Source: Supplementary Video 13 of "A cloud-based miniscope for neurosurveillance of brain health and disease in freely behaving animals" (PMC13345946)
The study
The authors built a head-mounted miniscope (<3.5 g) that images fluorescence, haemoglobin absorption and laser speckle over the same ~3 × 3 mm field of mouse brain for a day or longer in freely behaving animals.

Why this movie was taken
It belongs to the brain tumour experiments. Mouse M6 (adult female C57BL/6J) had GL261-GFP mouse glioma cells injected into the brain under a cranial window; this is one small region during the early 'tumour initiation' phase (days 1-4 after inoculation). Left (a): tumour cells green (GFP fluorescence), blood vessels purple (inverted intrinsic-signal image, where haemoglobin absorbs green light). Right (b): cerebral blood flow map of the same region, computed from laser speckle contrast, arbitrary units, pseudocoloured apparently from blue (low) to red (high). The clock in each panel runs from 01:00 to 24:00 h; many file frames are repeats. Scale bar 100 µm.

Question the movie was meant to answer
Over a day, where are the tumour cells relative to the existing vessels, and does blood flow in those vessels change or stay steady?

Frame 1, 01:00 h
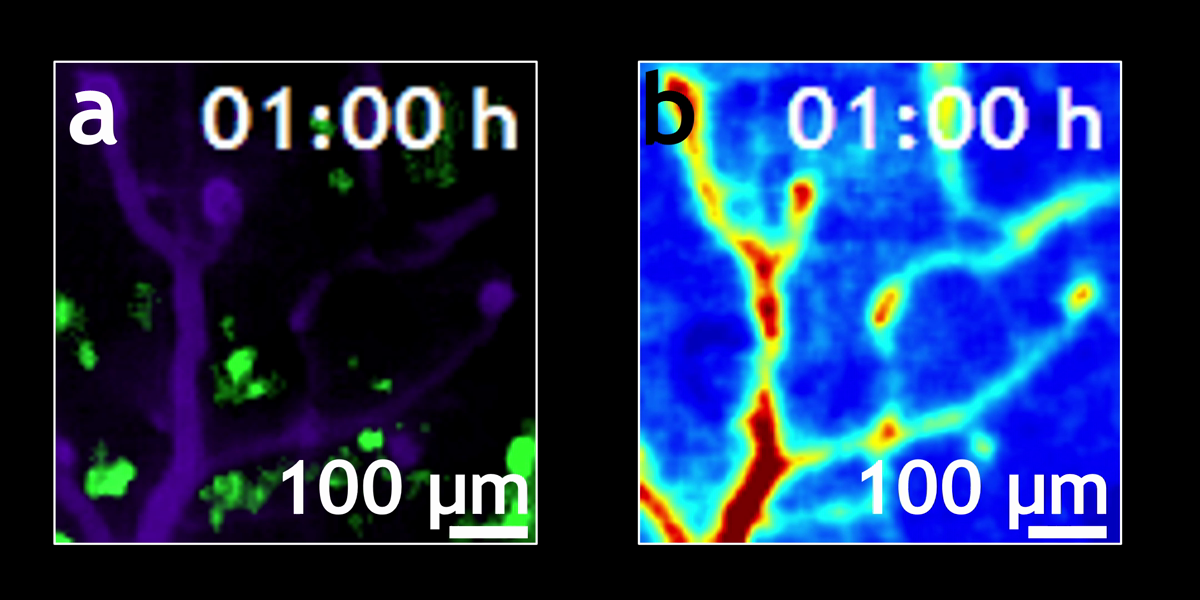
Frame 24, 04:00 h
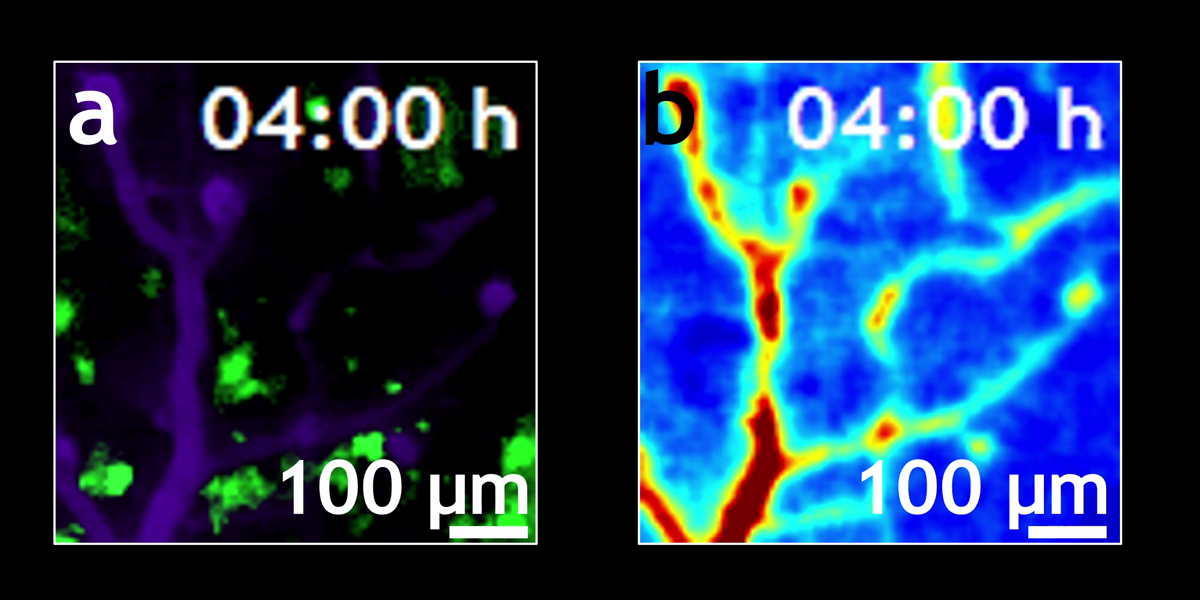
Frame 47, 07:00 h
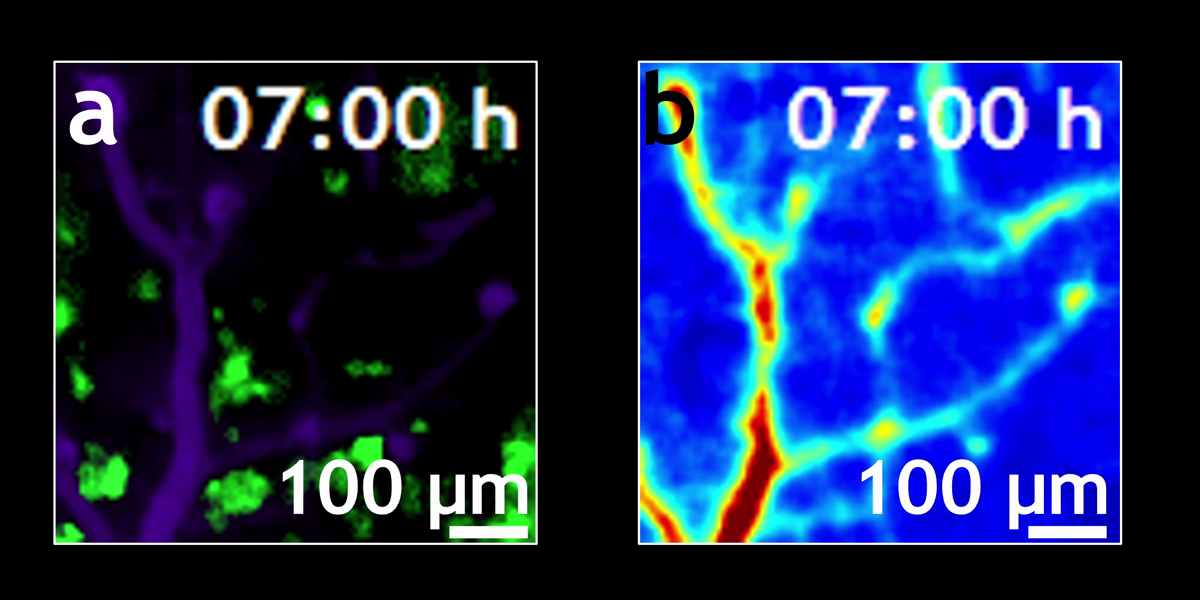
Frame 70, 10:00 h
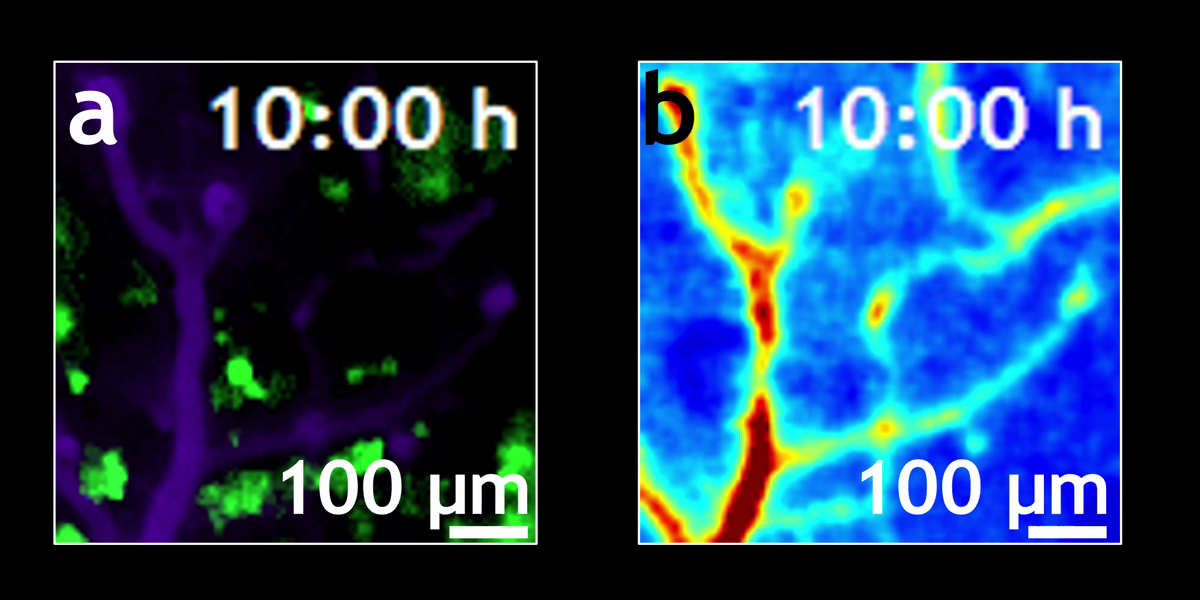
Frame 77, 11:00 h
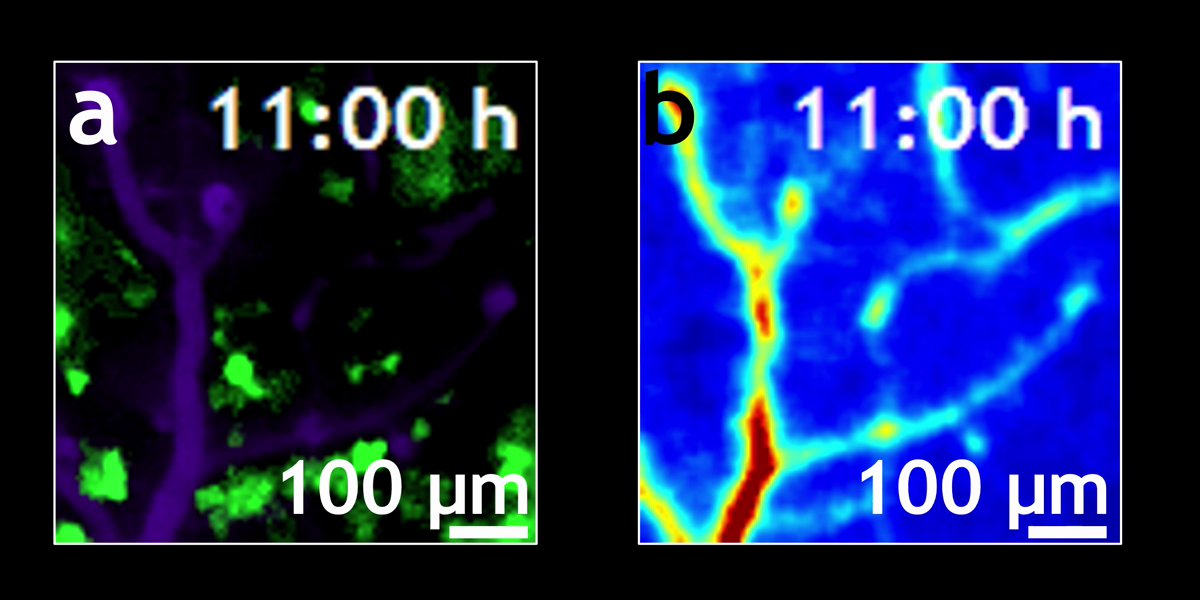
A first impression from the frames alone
The 'avascular' low-flow patch coincides with a diffuse haemoglobin haze and sits level with the trunk's flow dip, suggesting static blood or an overlying static layer. Seen: the roundish patch left of the trunk is the lowest-flow tissue in the early maps (clearest 01:00-10:00). The close-ups show a faint, diffuse haemoglobin haze in about the same place, reaching the trunk's edge, which persists to 24:00. The unexplained flow dip on the trunk lies at about the same level, although the trunk keeps its width. The notes treated the patch as avascular and the dip as a separate puzzle. Established: haemoglobin absorbs green light whether or not blood moves, and static scatterers raise speckle contrast and so lower apparent flow. Inference: a small extravasated blood pool, clot or thickened layer, perhaps from the injection or surgery, could explain haze, low-flow patch and trunk dip together. A deep, out-of-focus, slowly perfused vessel is the main alternative. Bright GFP stays mostly outside the hazy area all day, so it could be a region glioma cells avoid, or one where absorption hides GFP.

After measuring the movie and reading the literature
Haze, weak-flow patch and vessel dip overlap partly
Beside one vessel in a mouse brain with early glioma, a blood-coloured haze and a weak-flow stretch of the vessel sit side by side all day, but the weakest-flow tissue is centred above the haze and only partly overlaps it, so one pool of still blood is possible but not shown.

What cannot be decided comes first. No depth-resolved imaging, multi-exposure speckle, red-cell histology or pre-inoculation image is available, so the cause of the haze, patch and dip is untested. The evidence is one site in one mouse over one day.

The first reader saw three real features. A haemoglobin haze left of the trunk is present in 24 of 24 hourly images. The trunk's apparent flow dips below 0.8 of both flanks in 24 of 24 hours, while its haemoglobin width is unchanged. A low-flow patch lies at or below the 6th percentile of parenchyma in 24 of 24 hours; it persists after 10:00, when the display merely darkens around it.

Do they coincide? Haze and dip are at nearly the same level. Haze and patch overlap only partly, after correcting a 4-12 px panel offset. The patch core lies about 65 µm above the haze core and has less than half its haemoglobin in 24 of 24 hours. But during the first ten hours the two are associated: negative correlation in 10 of 10 hours (-0.13 to -0.39) and overlap of 0.21-0.34 against 0.14 by chance. Later the association fades. The haze box is itself less perfused than median parenchyma in 24 of 24 hours. These results favour the first reader more than my pooled analysis did.

A test of stagnant blood was mixed. Next to the trunk, haze-level flow exceeds the mirrored side in 24 of 24 hours in Video 14 and 22 of 24 in Video 13, which suits a deeper perfused vessel. Farther out it is higher in only 1 of 24 and 7 of 24. Trunk halo, image smear and tumour cells on the other side confound both.

Video 14's grey panel shows the haze leaning toward a tributary stub, but it is the same recording (r=0.98), so there are no independent replicates. The dip varies less than its flanks over the day, as static scattering or mixing with tissue signal would give.

My leading reading is an out-of-focus vessel beside a partly overlapping low-perfusion territory, at about 40%. A single static pool, at about 20%, remains open; it cannot easily explain the upper patch core.

GFP is absent from the haze box in 24 of 24 hours yet enters the patch core late. Absorption could explain that.

The paper prints the region without comment; its second tumour animal, histology and timeline do not settle it. The nearest opened paper shows how static scattering lowers speckle flow. What remains is a caution about one site.

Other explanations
1) One static blood pool, clot or thickened layer behind all three: about 20%. For: early overlap above chance and negative correlation in 10 of 10 h; low flow in the haze box in 24 of 24; dip level with the haze; surgery and inoculation were only days earlier (Supp. Fig. 11). Against: the lowest-flow core is about 65 µm above the haze core and has less than half its haemoglobin in 24 of 24 h; association fades after h10; the haze box follows global flow (r=0.93), though neighbouring scattered light could cause that.
2) Local static scatterer over the trunk only, including the GFP clump at its right: about 20%. For: the dip falls less than its flanks over the day (Video 14 first to last third 0.37 to 0.27, upstream 0.61 to 0.37). Against: mixing with parenchymal signal would do the same.
3) Display, focus or window artefact: about 15%. Dark objects with low apparent flow exist in this window (round spot F 0.02 against 0.154; bar 0.02 against 0.141), and rod-shaped low-flow marks occur in both M6 and M7 maps. Against: the patch drifts left with the vessels (noisy tracking), and haze and dip survive separate processing.
4) True narrowing: about 5%; haemoglobin width is unchanged, at about 7 µm resolution.

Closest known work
Nearest, PMC10153266 (opened): multi-exposure speckle after photothrombotic stroke, where about a 5% fall in dynamic scattering gives about a 20% LSCI flow underestimate. Same: static scattering can imitate low flow. Differs: stroke, cause measured, no haze. Left as new: only one unexplained site in a glioma window with a haze beside a dip; the mechanism is not new and not demonstrated here.
PMC6327063 (opened at passages): earlier three-channel miniscope with brain tumour; passages read do not describe this.
PMC11699174 (not opened, abstract opening): static layers above and below vessels in LSCI; phantoms and mouse ear.
Searches in checks gave no match in the openings shown.

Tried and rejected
My first conclusion, overlap no better than chance, is withdrawn: it rested on pooled images, and hourly counts show weak but consistent early overlap. My claim that haze flow is not low is narrowed to the strip next to the trunk, where halo is likely. Video 14 as replicate: rejected. A dark CBF spot at (97,242) in Video 14 as the patch: rejected, it maps outside the region. Rarity of the dip: not established; an automated search flagged about 30 dips in Video 14, including the trunk just below the fork, though many flags are junction or skeleton errors.

